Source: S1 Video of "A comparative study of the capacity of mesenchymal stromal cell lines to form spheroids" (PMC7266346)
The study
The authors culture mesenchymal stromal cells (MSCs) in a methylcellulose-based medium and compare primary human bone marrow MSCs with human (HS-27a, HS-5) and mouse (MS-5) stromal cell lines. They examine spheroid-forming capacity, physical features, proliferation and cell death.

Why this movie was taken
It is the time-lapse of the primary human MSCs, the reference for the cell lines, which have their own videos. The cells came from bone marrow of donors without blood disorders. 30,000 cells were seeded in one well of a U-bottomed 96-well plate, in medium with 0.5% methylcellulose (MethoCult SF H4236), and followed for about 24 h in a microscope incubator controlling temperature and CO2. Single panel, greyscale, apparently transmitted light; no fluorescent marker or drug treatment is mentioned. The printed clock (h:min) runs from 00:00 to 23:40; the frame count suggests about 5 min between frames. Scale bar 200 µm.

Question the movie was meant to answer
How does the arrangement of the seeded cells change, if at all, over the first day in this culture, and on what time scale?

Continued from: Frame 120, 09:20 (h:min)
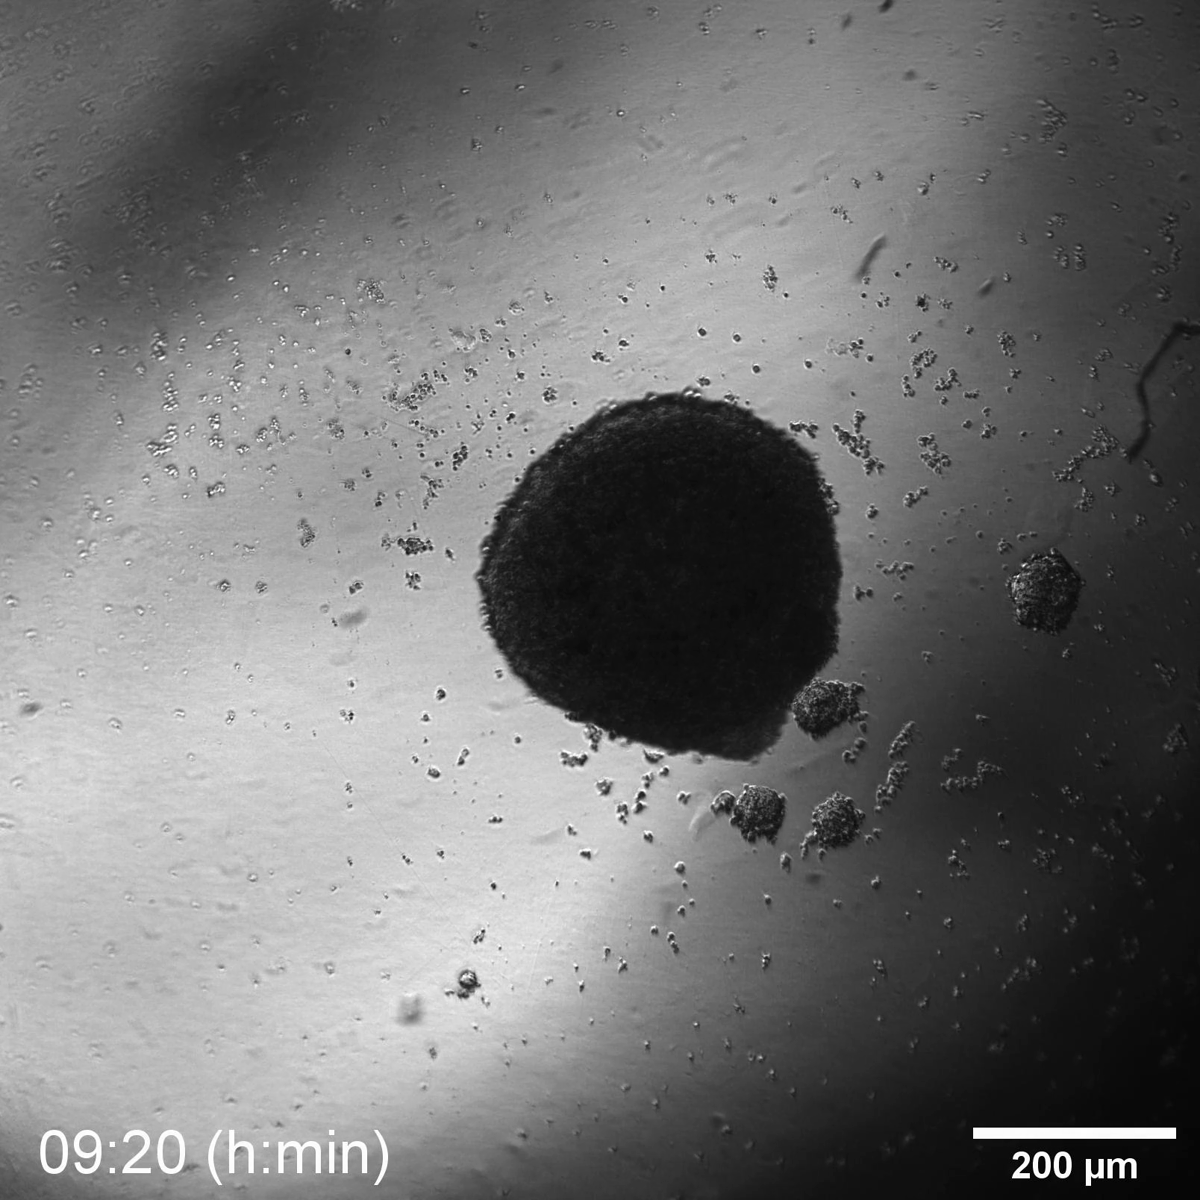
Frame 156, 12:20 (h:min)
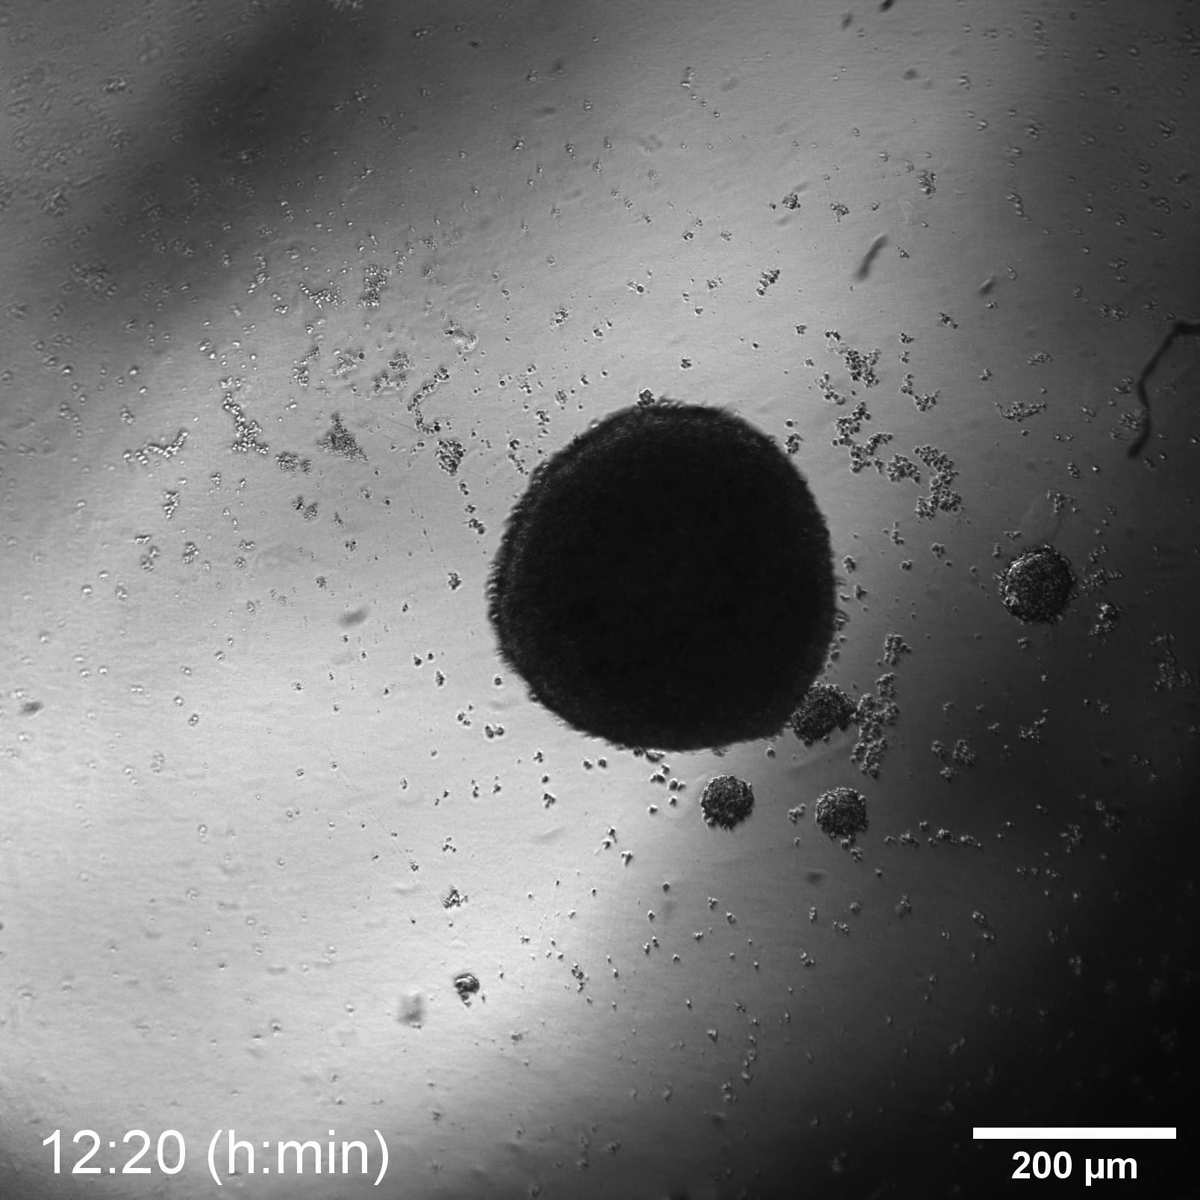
The MSC aggregate is now mainly rounding up rather than shrinking, and it has become close to a compact spheroid. The fused lobe's remnant persisted as a blunt corner until about 11:20, then blended into a continuous curve by 12:20. Cells probably rearranged there under tissue surface tension, generated by adhesion and cortical actomyosin. The body narrows only from about 0.36 to 0.34 mm in three hours, nearly 4 µm per hour, its edges moving at less than 0.1 µm/min, so close packing probably resists further contraction.

Recruitment continues at the surface: a small group reached the left margin around 09:50 and a chain touched the right around 10:50, and each lost its separate outline within about 30 minutes, by incorporation or by slipping beneath the rounded edge. The neighbouring clump lies against the spheroid's outline, perhaps overlapping it, but still has its own boundary. A round body overhangs the floor, so this clump may meet it only in projection. The lower satellite took in its side cluster and became a smooth ball about 50 µm across, while loose cells elsewhere joined into branched chains.

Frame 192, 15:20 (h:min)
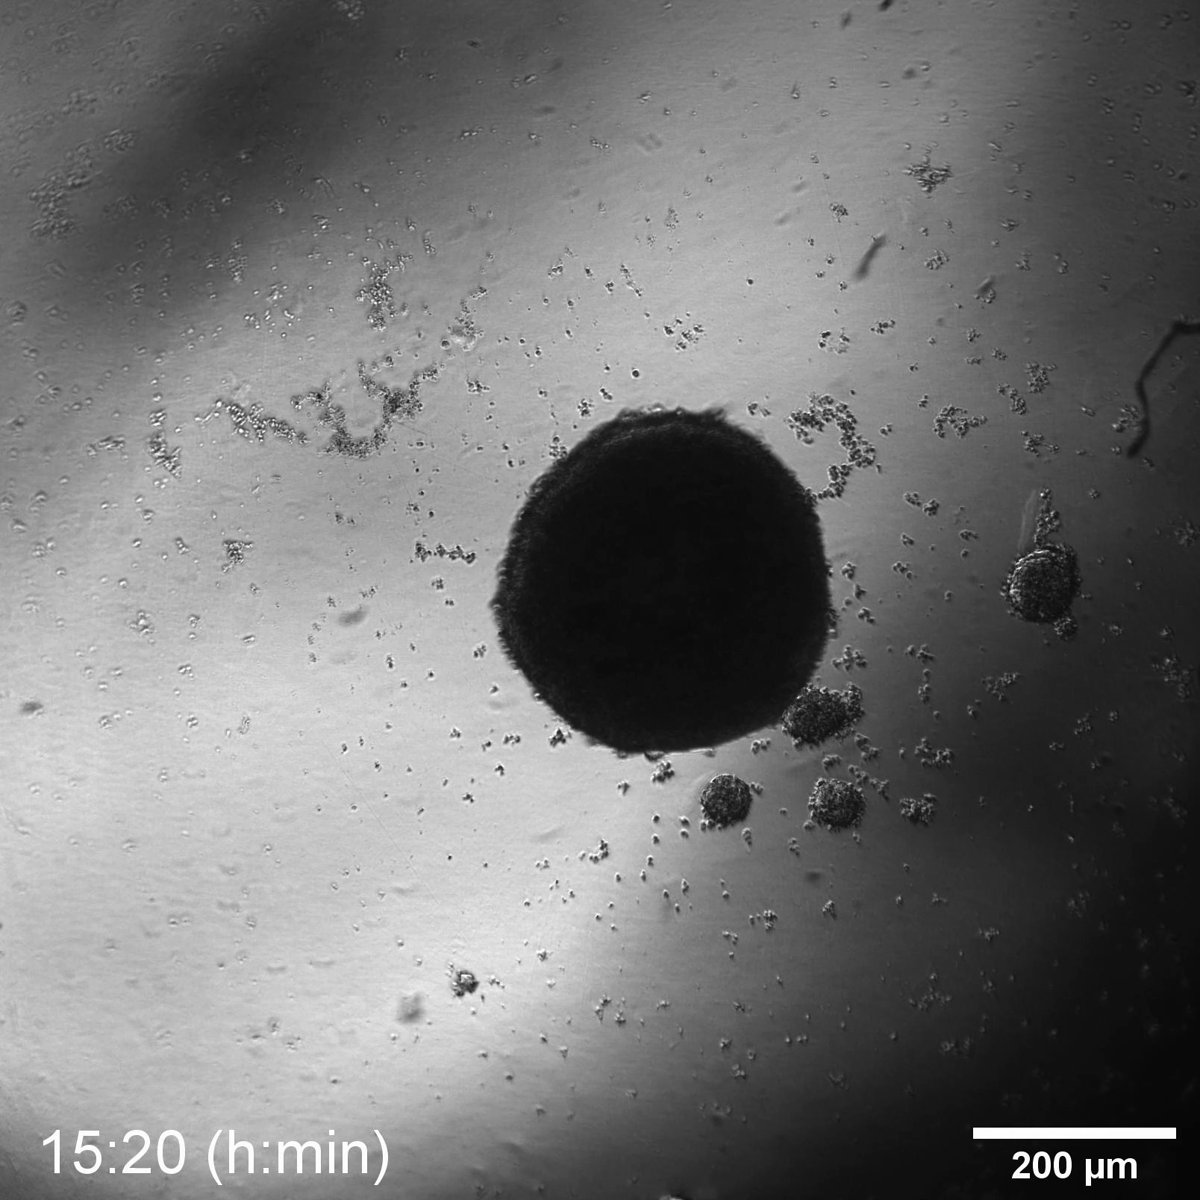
The MSC spheroid contracts only slowly now, by about 2.5 µm per hour, and changes mainly by catching latecomers. It narrows from about 0.34 to 0.33 mm in three hours, most edges shifting by a few micrometres, so cortical tension is probably close to balanced by the resistance of packed cells. The outline is still faceted, with a flattened right shoulder, so rounding is incomplete.

A loose chain slid onto that shoulder by about 13:20. Its contacting end lost its separate outline within roughly an hour, but the rest stayed as a hook of distinct cells, suggesting that incorporation, if that is what it is, proceeds from the contact point. A small group docked on the upper left around 14:20 and blended in by 14:50.

The satellites recruit too: the clump at the margin took in its adjoining chain, growing from about 60 to 80 µm wide while keeping its boundary, and the far-right satellite gained a tail. Uphill on the left, rafts linked into a V-shaped network, so stray cells or cell fragments still stick to one another.

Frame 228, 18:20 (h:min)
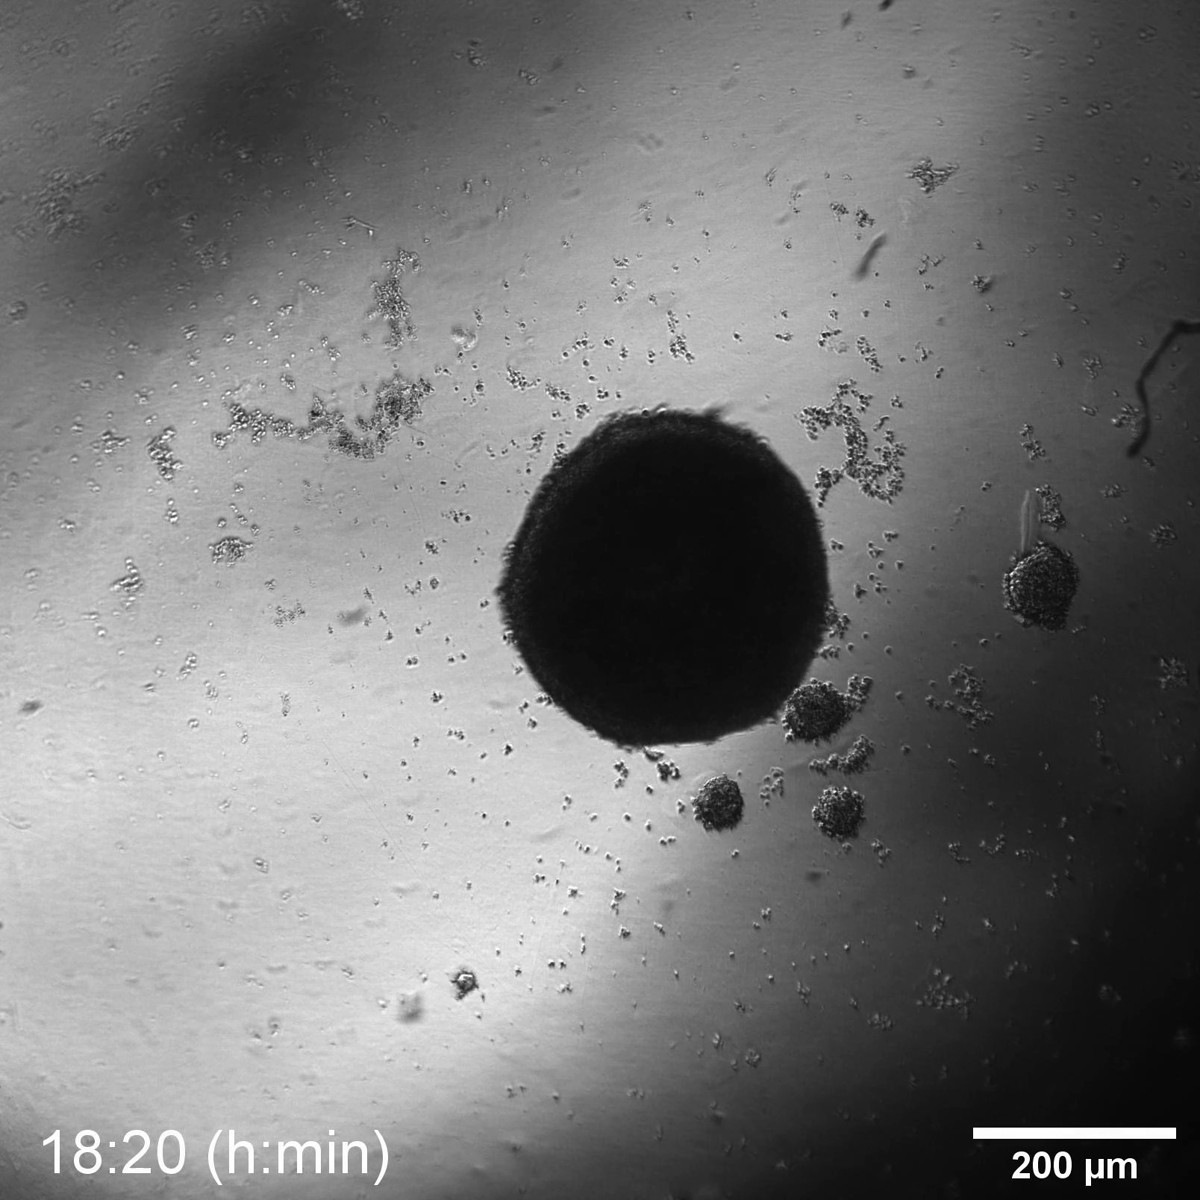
The MSC spheroid keeps compacting very slowly rather than stopping. It narrows from about 0.335 to 0.325 mm in three hours, still nearly 3 µm per hour, and keeps its faceted outline. Cortical tension may be working against nearly packed cells. Alternatively, a body still somewhat flattened could be thickening as it narrows: aggregates of two mammary epithelial lines were disc-shaped at 24 h and spherical only by 48 h (PMC6361217).

Recruitment goes on. A chain about 50 µm long slid onto the left margin by 15:50, shortened steadily and was mostly gone by 17:20. Its cells may have been incorporated, but some could have slid beneath the spheroid's overhanging edge. The hook at the right shoulder instead gained another chain around 16:20–16:50 and remains outside as distinct cells, so its incorporation has stalled.

The satellite at the margin tightened from about 80 to 65 µm, apart from a side cluster, yet still has its own boundary. Uphill, the V-shaped network thickened and linked with its left-hand raft while hardly moving downslope, so stray material joins locally even where gravity no longer carries it quickly.

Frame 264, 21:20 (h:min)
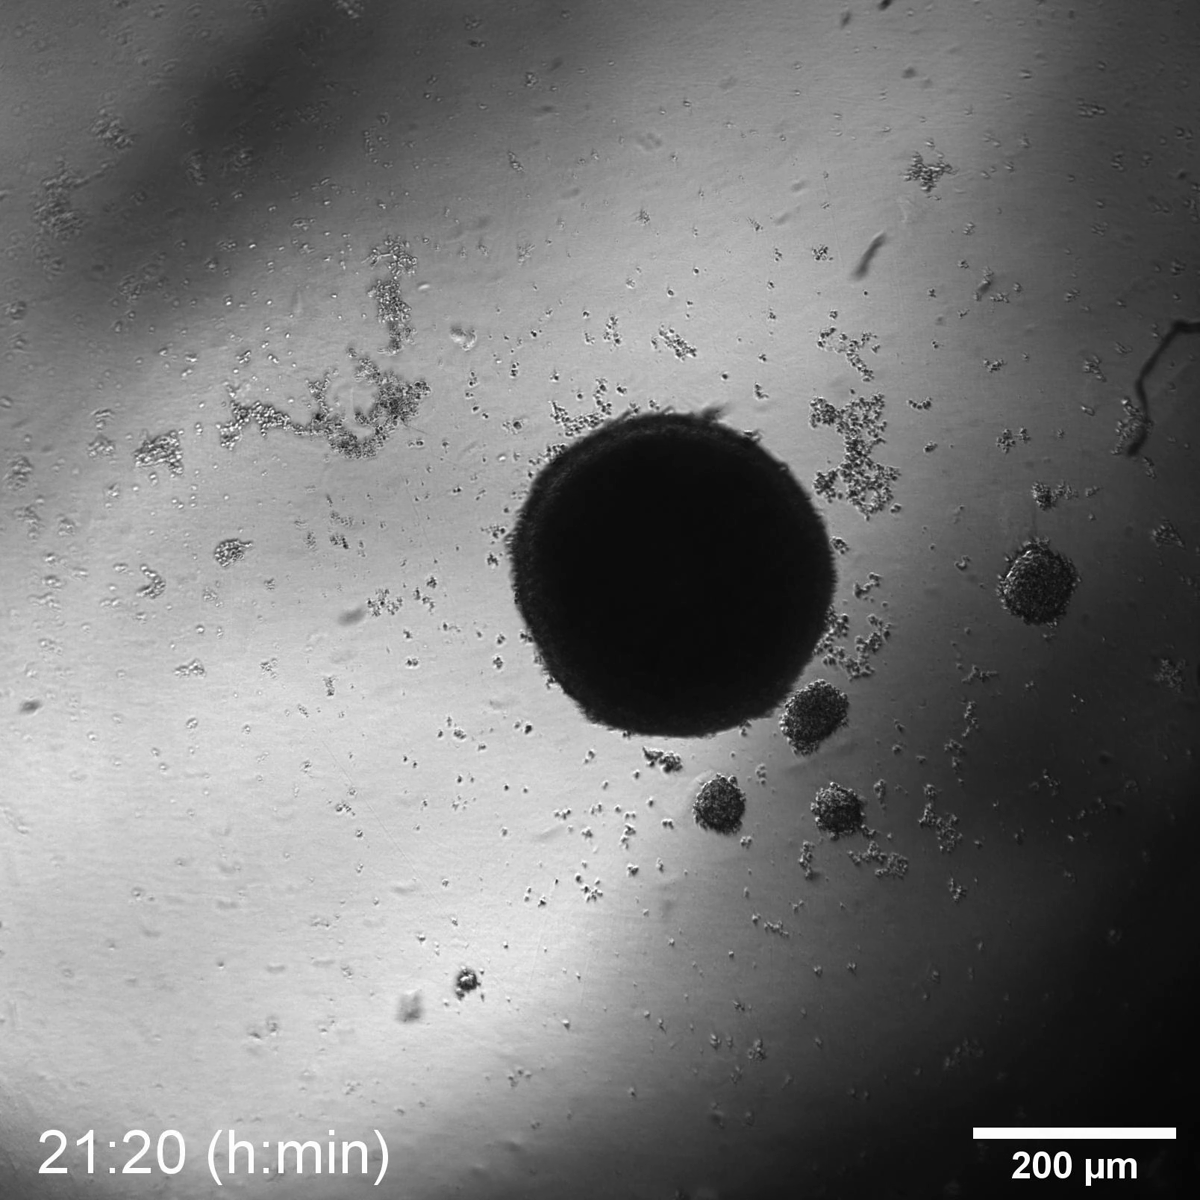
The MSC spheroid moves as one coherent body, only weakly held by the floor. From 18:20 to 19:20 it drifted about 25 µm to the left. By 19:40 it had jumped about 25 µm upward, by 20:20 it lay some 35 µm to the right of its 19:20 position, and by 20:50 it had settled close to where it began, while the satellites stayed almost still. A projection at its upper edge vanished and reappeared, so it probably rocked or rolled. The cause is unclear: a jolt or local flow is plausible, because loose cells rearranged in the same window, though cell forces cannot be excluded. Its width still creeps down, from about 0.325 to 0.32 mm.

The movement tests the marginal satellite's attachment. As the spheroid shifted, a clear strip up to about 20 µm wide opened between them, then closed without dragging the satellite, so no strong bond joined them. Yet the satellite can incorporate cells: around 19:30–19:40 a chain from below slid onto it, rounded into a lobe and had largely been taken in by 21:20, leaving an oval about 65 × 75 µm. On the right shoulder, the stalled hook filled into a denser raft of distinct cells rather than fusing.

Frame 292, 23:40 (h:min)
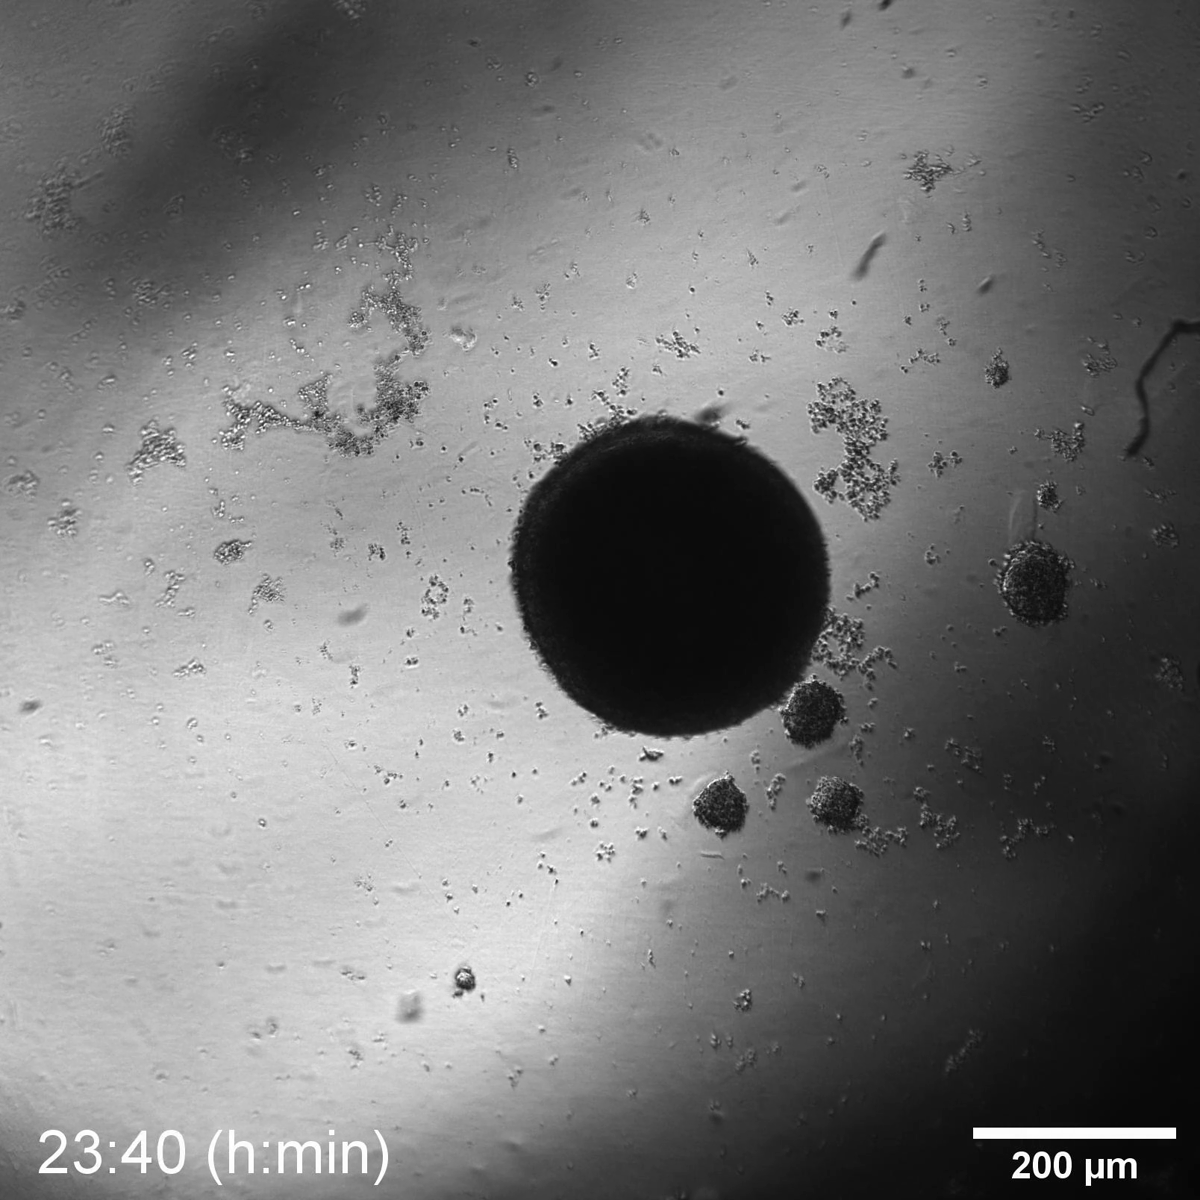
The MSC spheroid is about 0.31–0.32 mm across and shows no repeat of the earlier rocking, but it has not quite stopped contracting: its width still falls by about 2 µm per hour. Packed cells probably resist most of the cortical tension, leaving only slow compaction or rounding in depth.

Accretion continues around it. The chain above the right-shoulder raft joined it by about 22:30, yet the raft's cells remain distinct. A dark clump under the lower margin reached the edge by 21:45 and had mostly disappeared by 22:05, either incorporated or hidden beneath the overhang. The marginal satellite tightened slightly, to roughly 60 × 65 µm, but still has its own boundary, so it remains separate from the main body, perhaps without true contact.

Over the day, cells gathered into a bed within about an hour, the linked sheet retracted fastest before 02:30, and rounding took until about 12:00, with slow contraction throughout the rest. These donor cells therefore form a cohesive spheroid in this well within a day, although brightfield cannot show which adhesion molecules act or whether the opaque core is alive.

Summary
Primary MSCs, rounded after detachment, built a cohesive spheroid within a day, in overlapping phases. First, gravity did most of the gathering: scattered cells at 00:00 slid into a crowded bed that from 00:30 converged evenly by about 1% per minute. From 01:00 to 01:10 the bed began acting as a linked sheet, and it then retracted from about 0.9 mm (01:10) to 0.55–0.6 mm (02:25). Its interior compacted throughout, by about 10% in each of the intervals ending 01:25 and 01:45 and 12% by 02:25, while the rim also folded and thickened. Contraction then slowed, to 0.43 mm at 04:25 and 0.34 mm at 12:20, as the centre darkened, corners blunted and an attached lobe was absorbed. It never quite stopped: width fell by 2–3 µm per hour to about 0.31 mm at 23:40.

The likely machinery is integrin links through cell-borne matrix, cadherin adhesion and cortical actomyosin, with packed cells resisting. This is inferred: in epithelial lines, blocking E-cadherin or actin polymerisation impairs spheroid formation, and inhibiting FAK slows early aggregation (PMC6361217). Small clumps that rounded on their own by 04:25 best support intrinsic compaction, because gravity alone should not make compact balls.

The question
The seeded cells change from a scattered, mostly single-cell layer into one dominant compact spheroid with several small satellites. Gathering takes about one hour (00:00–01:10). Fast retraction follows until about 02:25, with the folding rim shown at 01:25. Slower compaction and rounding run to about 12:20, and only slow contraction, under 10% of the width, follows up to 23:40.

The movie answers the question clearly for arrangement and timing in this one well. It answers only partly how the change happens: gravity and cell tension overlap early, the rim never outruns freely sliding clusters (5–8 µm/min around 01:25–01:45), and no molecules are labelled. It does not show variation among donors, internal structure, division or survival.

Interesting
1. The sheet shrank nearly evenly from centre to rim (01:10–03:20), with folding at the margin added on top. Even shortening fits tension carried through the whole cell network, but sliding into a bowl could also give it. In the study's MS-5 movie the sheet contracts away from the place where loose cells collect, so tension can outweigh gravity there. The even shortening is clear, its cause uncertain. Test: blebbistatin and a flat-bottomed well, with light-sheet imaging of membrane-labelled cells.

2. A compact satellite lay against the spheroid's outline from about 06:20 to 23:40 without fusing, although the necked lobe merged by 12:20 and another clump vanished at the margin between 08:40 and 09:20. When the spheroid shifted (19:20–20:20), a clear gap opened and the satellite stayed behind, so the two were not firmly joined and may have met only in projection, beneath an overhang. The separation is clear, the geometry a guess. Test: side-view or light-sheet imaging of two-colour spheroids placed in true contact.

3. Late stray material formed loose networks that never rounded, and its grains look smaller than the seeded cells. They could be dying cells, fragments or a less contractile subset. Low confidence. Test: viability and caspase dyes, with nuclear labelling.

